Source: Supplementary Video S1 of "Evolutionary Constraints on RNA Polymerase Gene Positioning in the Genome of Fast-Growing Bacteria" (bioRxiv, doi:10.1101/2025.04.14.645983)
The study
The authors move the rplKAJL-rpoBC locus, which encodes the β and β' subunits of RNA polymerase plus some ribosomal proteins, to different places in the two-chromosome genome of the bacterium Vibrio cholerae (strain N16961), and test what its position does to the cells. The relocated strains are called movants.

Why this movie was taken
Growth curves follow optical density only, so single cells were also filmed. This movie is the parental strain, with the locus at its original place near the replication origin of the main chromosome. It is the reference for three movants filmed in companion videos. Cells were grown in LB to OD600 about 0.5, diluted 1:300, placed on an LB-agar layer and kept at 37 °C. Single panel, transmitted light, 60X, no fluorescent marker described. The methods state one image every 2 min for 3 h; this file has 44 frames and its printed clock (min) is masked, so the exact span is unsure. Focus was adjusted by hand between acquisitions. Scale bar 5 µm.

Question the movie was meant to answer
How do individual parental cells behave over time on rich medium, in growth, division, shape and survival?

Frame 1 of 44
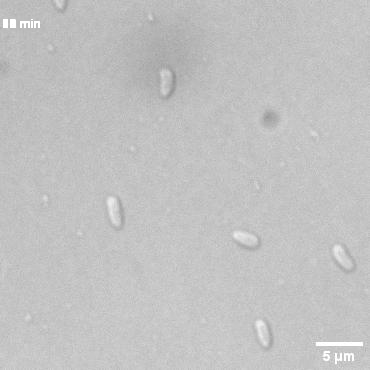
Each rod is a single Vibrio cholerae cell with a genome split between two chromosomes. The cell elongates by inserting new peptidoglycan into its side wall, copies and separates both chromosomes, then builds a division septum at midcell with the FtsZ machinery. In rich medium the pace depends largely on how fast it can make ribosomes and RNA polymerase. This parental strain keeps rplKAJL-rpoBC near the origin of the main chromosome. In fast-growing bacteria, overlapping replication rounds give origin-proximal genes extra copies, so the locus is probably at high dosage just when demand for transcription and translation peaks. The movie sets the single-cell reference for growth, division, shape and survival against which the movants can be judged.

At the start, five whole cells and part of a sixth lie well apart on the LB agar, so each can found its own microcolony with little early competition for space or nutrients. They are short rods, roughly 3 µm long, some slightly curved, as expected of a vibrio whose curvature in other work depends on the periplasmic protein CrvA. None shows a clear midcell constriction, and none is filamentous or visibly lysed. They came from a growing culture, but one frame cannot show whether they are already growing here or still adjusting to the agar.

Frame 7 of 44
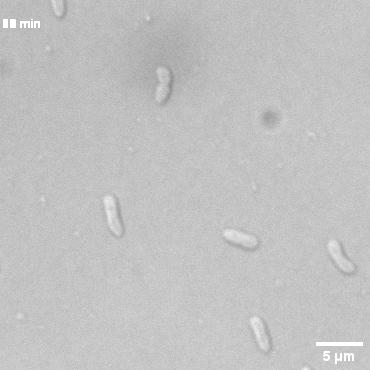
The cells are already growing on the agar, so any adjustment period was short or had ended by the first frame. All five whole rods lengthen steadily, by roughly a third in six frames, with little change in width. This fits new peptidoglycan going into the side wall under MreB guidance, as known in other rod-shaped bacteria, while ribosomes supply the protein for new cytoplasm and envelope. At this pace a cell doubles its length and area in about 12 to 15 frames, or 24 to 30 min if the frames are 2 min apart as the methods state.

The uppermost whole cell is furthest into its cycle: a midcell waist becomes clear over the last two frames, as the FtsZ-directed septal machinery probably builds wall inward. Its halves are still joined. The others show at most a faint narrowing, as expected when founders come from an unsynchronised culture. The rightmost cell's curve also becomes plainer as it lengthens. None has lysed or stalled.

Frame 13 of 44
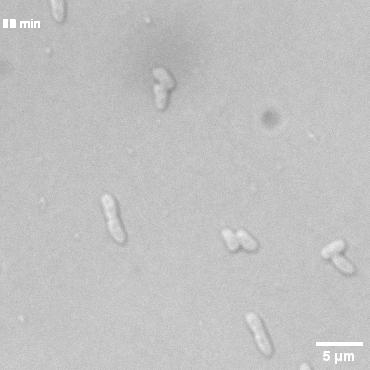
Three of the five founders divide in this interval. In the rightmost cell, a bent waist gives way to sharply angled daughters between frames 10 and 11; in the central cell the daughters swing almost side by side between 12 and 13. The uppermost cell parts more gradually: its waist kinks from frame 10, the halves stay end to end through 12, and they are visibly offset by 13. The waist lasts only about 3 to 6 frames before separation. In other V. cholerae work in minimal medium, septation likewise takes only about the last 10% of an 80-min cycle [PMC5353653], so a similar absolute time would fill more of a faster cycle like this one. Septal wall synthesis is probably the gradual step, followed by amidase cleavage of the last shared peptidoglycan, which frees daughters pushing against agar friction to pivot or slide. Flagellar motion could contribute, but the daughters stay in contact.

Each division yields roughly equal rods of about 2.5 µm, consistent with midcell FtsZ placement. In V. cholerae this depends mainly on SlmA keeping septa off unsegregated chromosomes, with Min mattering only when chromosome organisation is altered [PMC5353653]. The left and lower founders continue to about 5 µm; the left now has a clear waist, the lower a fainter one. This spread reflects differences in cell-cycle stage, with no sign of blocked division or lysis.

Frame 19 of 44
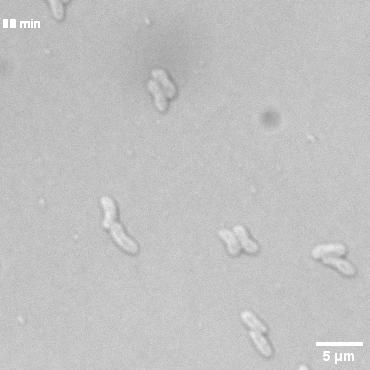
The last two founders complete division, so all five whole founders have now produced two daughters. The left cell keeps lengthening while its waist deepens and its halves bend, then the new poles slip past one another between frames 18 and 19; the lower cell's halves separate in the same interval. The left cell reaches nearly 7 µm and the lower a little under 6 µm, against about 4.5 µm in the earlier dividers. Slower septum completion or later daughter separation could each explain this, since the outline cannot show when the cytoplasms became separate. The left cell's daughters are also unequal, about 3.4 and 4.3 µm.

The first-born daughters grow by about 30% without an evident pause, in line with the earlier growth estimate. Sisters in the uppermost and central pairs lie nearly parallel, probably because elongation against agar friction and contact with each other makes them slide rather than push apart. No cell visibly lyses or stops growing.

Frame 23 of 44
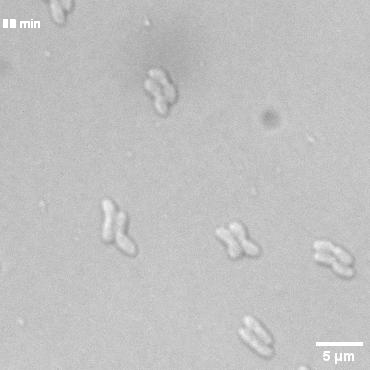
The cells enter a second round of division while the youngest sisters settle side by side. Daughters of the uppermost, central and rightmost founders now have waists 10 to 12 frames after their own birth, at roughly 4 to 5 µm. None has clearly separated, though several halves are already bent. This pace fits the earlier growth estimate, with chromosome duplication and divisome assembly probably keeping pace with elongation.

In the left pair, the lower daughter shows a waist within about a frame or two of separating. Its next cycle therefore probably began before the sisters parted, which favours late separation, or a cycle that continued despite slow septation, over a general growth delay. The lower pair lengthens without a clear waist.

Both late-separating pairs shift from end-to-end to overlapping between frames 19 and 20, then slide further alongside. Elongation against agar, plus sister adhesion, could drive this compact packing. No cell lyses or becomes filamentous.

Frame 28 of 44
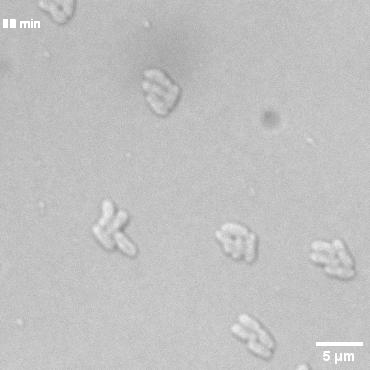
The second round of division is nearly complete, and the colonies have caught up with one another. In the rightmost pair, and in the lower daughter of the uppermost pair, newborns swing apart between frames 24 and 25; the central pair follows between 25 and 26, when the uppermost also reaches four cells. These separations come 12 to 14 frames after each founder divided, which matches the growth estimate.

The left pair reaches four cells by frame 27, and one lower sister splits by frame 28 while the other still has a waist. These come only about 8 to 9 frames after their founders' visible separation. Such short intervals strengthen the case that those founders kept growing and cycling while septation or daughter cleavage lagged, so cell-cycle progress was not itself delayed.

Again a slow waist gives way to an abrupt kink, plainest in the left colony's upper daughter. Swinging and sliding fold the newborns into compact clusters rather than chains, probably through elongation against neighbours and agar friction. No cell visibly lyses or becomes filamentous.

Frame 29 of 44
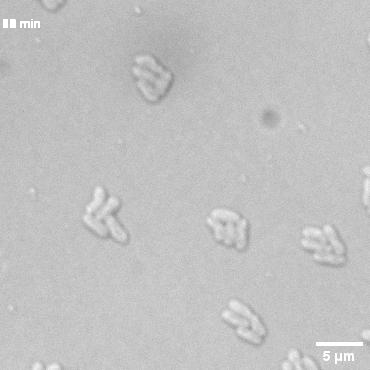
The colonies are between divisions: newborn cells elongate only slightly in one frame, and no new separation is clear. All five clusters move together because the field has shifted, so this is not motility, and the cells appearing at the edges are not newborns. One newly exposed group beyond the lower colony already has at least three cells, so multiplication is not confined to the followed founders.

The lower colony's remaining undivided sister still has a waist at roughly 5 µm, with its halves in line. Its sister has already split, so timing differs even between sisters. Small differences in birth size or septum completion could explain this.

In the left colony, the two upper cells swing closer to parallel, leaving the four rods in a chevron. Growth against agar friction and neighbours probably drives this realignment. The other clusters keep their arrangement, and no cell visibly lyses or becomes filamentous.

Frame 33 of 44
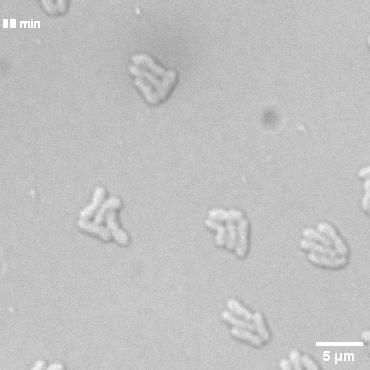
The lower colony reaches four cells as its last undivided sister finishes dividing. Its halves are still nearly in line at frame 30, then bend apart until the newborn tilts clearly outward by frame 33. This is 12 to 14 frames after its founder separated, an ordinary interval, so the cell was not blocked even though its sister split several frames earlier. The swing is less abrupt than before, probably because adjoining rods restrict pivoting.

Elsewhere the cells elongate and the third round begins. The central colony's outermost side rod lengthens by about a quarter, to roughly 4 µm, consistent with the established growth rate. Another rod across that colony's end gains a notch near its middle, and the rightmost colony's long edge rod bends at its middle by frame 33, so septa are probably forming in both.

The rightmost colony closes its internal gap as its rods come closer to parallel, while the left colony's chevron tightens. Growth pressing neighbours together against agar friction could explain both, without motility. No cell visibly lyses or becomes filamentous.

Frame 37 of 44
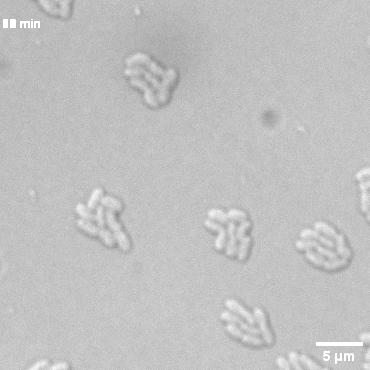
The colonies are in their third round of division, again out of step. The rightmost colony's bent edge rod separates at about frames 34 to 35, only 9 to 10 frames after its own birth. In the left colony, one upper rod's waist gives way between frames 35 and 36 and a daughter swings out beside its sister. Other rods there look divided, giving roughly seven or eight cells about 9 to 10 frames after the four-cell stage. Short intervals are therefore not confined to the lineages that separated late in the first round.

In the central colony, the outermost rod elongates to about 4.5 µm, then kinks sharply at midcell by frame 37. The notch in the end rod has deepened into a cleft, supporting the earlier septum reading. The uppermost colony's lowest rod kinks in the same way, though crowding makes exact counts unreliable.

The lower colony lags, as expected from its later second round: its lowest rod bends at a waist while its side rod keeps lengthening without a clear one, one end tilting away from its neighbours. Growth and septation remain coupled, with no visible lysis or filamentation, so nutrients are probably not yet limiting.

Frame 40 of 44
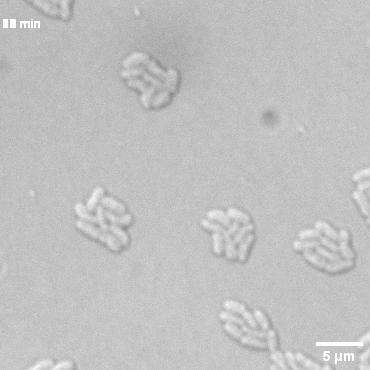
The third round of division is now finishing, and the lower colony catches up. Its side rod, about 4 µm and without a clear waist at frame 37, narrows at frame 38 and becomes two angled daughters by frame 40, only about 7 to 9 frames after its own birth. The long upper rod beside it also splits around frames 38 to 39. Rapid progress from visible waist to separation suggests that septum assembly was already under way before the outline showed it.

In the left colony, an in-line pair buckles between frames 37 and 38, folding its cells into the cluster. Interior rods of the central colony tilt into a Y-shaped arrangement over the same step, probably as separating daughters release compression from growing neighbours. In the uppermost colony, newly separated daughters at its lower end swing out together as a lobe. A rod at the rightmost colony's edge kinks outward by frame 40.

The lower colony's outer daughter now touches the neighbouring colony. Growth and division can close such gaps without motility, and contact may begin to restrict expansion there. No cell visibly lyses or becomes filamentous.

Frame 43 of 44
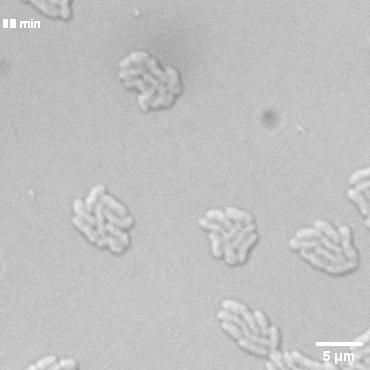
The colonies are mainly elongating between waves of division, with little clear new separation. The four founders' colonies still free of neighbours have spread by roughly 10 to 16% in outline area over three frames, close to the 15% expected if biomass still doubles about every 15 frames. Growth has therefore not visibly slowed after three rounds of division, so nutrients and ribosome supply probably still suffice.

In the rightmost colony, the kinked edge rod stands further out and a cleft opens beside it, while rods on the opposite side extend outward, giving the cluster a fan shape. A side rod of the central colony bows outward, and an in-line pair along the left colony's lower edge buckles into an angle. Edge cells have a free side, so elongation probably pushes them there. The lower colony's outer daughter lengthens and still touches its neighbour, without obvious buckling at that contact.

Individual rods can still be made out side by side, suggesting the colonies remain largely one cell thick. No cell visibly lyses or becomes filamentous.

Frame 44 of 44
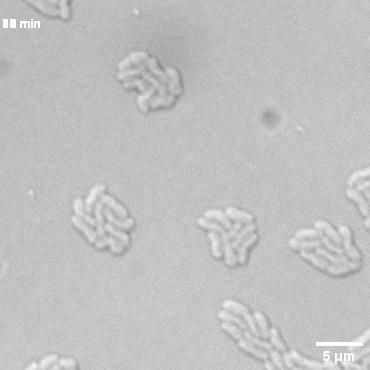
The lower colony and its neighbour now pack together more continuously: the outer daughter at their contact swings within one frame by roughly 35°, from steeply oblique to nearly along the colony's axis, and the cleft beside it narrows. Elongation had probably been loading this junction until the rod slipped and pivoted, so contact redirects growth here rather than visibly stopping it. A final daughter cleavage could also have freed it, but the outline does not settle this.

Elsewhere the cells mainly elongate, with the rightmost colony's edge pushing slightly outward and no clear new separation.

As a reference, the parental founders completed roughly three unsynchronised rounds of division while biomass doubled about every 15 frames. Second-round intervals were mostly 12 to 14 frames, though several cells divided after only 8 to 11. The cells kept their short-rod shape without visible lysis or filamentation. That fits ample ribosome and RNA polymerase supply, but only comparison with the movants can show whether the locus's origin-proximal position matters.

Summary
Each parental *V. cholerae* rod elongates, constricts at midcell and separates into two daughters that repeat the cycle. Side-wall peptidoglycan synthesis and FtsZ-directed septation, known from other work, probably drive this, sustained by ample ribosome and RNA polymerase supply. Five well-spaced founders were already lengthening by a third over frames 1–7. Three divided at frames 10–13 and two at about frames 18–19. Second-round separations ran from about frame 24 to 33, and a third, unsynchronised round from about frame 34 to 40. Second-round intervals were mostly 12–14 frames, though several cells, mainly in the third round, divided after only 8–11. Colony biomass doubled about every 15 frames throughout. The companion films' visible clocks advance 2 min per frame, as the methods state; at that interval the doubling takes about 30 min and this film spans 86 min. Separating daughters often swung abruptly, then growth against neighbours and agar probably folded them into compact colonies, apparently one cell thick. Outlines still expanded by roughly 10–16% over frames 40–43, so growth had not visibly slowed. By frame 44 the lower colony had merged with its neighbour.

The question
The movie answers the question partly. All five founders grew (frames 1–7), divided (10–19) and founded colonies still expanding near the end (40–44). Cells remained short, sometimes curved rods, without filamentation or visible lysis; two founders reached nearly 6 and nearly 7 µm before separating. Division timing varied between cells and even between sisters (28–33). Survival is judged only by outline and continued growth, since no viability marker is described. Five founders, crowding after about frame 35 and this film's masked clock limit firm rates and third-round counts. In the companion films, outline area doubled in about 14–15 frames for Tnp+35 (one colony), 16–20 for Tnp+479II (two colonies) and 22–26 for Tnp+1120 (one colony), against about 15–16 here. That hints at slower growth with the locus far from the origin, but contrast differs and so few colonies cannot establish it. In earlier work on another ribosomal-protein locus, moving it away from the origin lowered its dosage and growth rate while division looked normal in time-lapse [PMC4395360].

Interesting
First, the two late-separating founders had unusually long bodies, yet some daughters divided only 8–9 frames later (19–28). Chromosome and division cycles may continue while septum completion or daughter cleavage lags. Confidence is modest: there are two lineages, and short intervals also occur elsewhere in the third round. A membrane dye with FtsZ and origin markers, plus cytoplasmic photobleaching across the septum, would separate these steps.

Second, sisters in the lower colony divided several frames apart (28–33), and the left founder's daughters were unequal (19). Unequal birth size or chromosome-cycle stage could set this timing. The timing difference is clear but its cause is not. Tracking many sister pairs with origin markers for both chromosomes would test it.

Third, daughters swing, slide alongside and fold into compact clusters rather than chains (19–29), and contact redirects a rod (43–44). Cleavage, agar friction and adhesion may combine; the behaviour is clear, its cause uncertain. Varying agar stiffness and comparing flagellar, adhesion-deficient and straight *crvA* mutants would distinguish them.

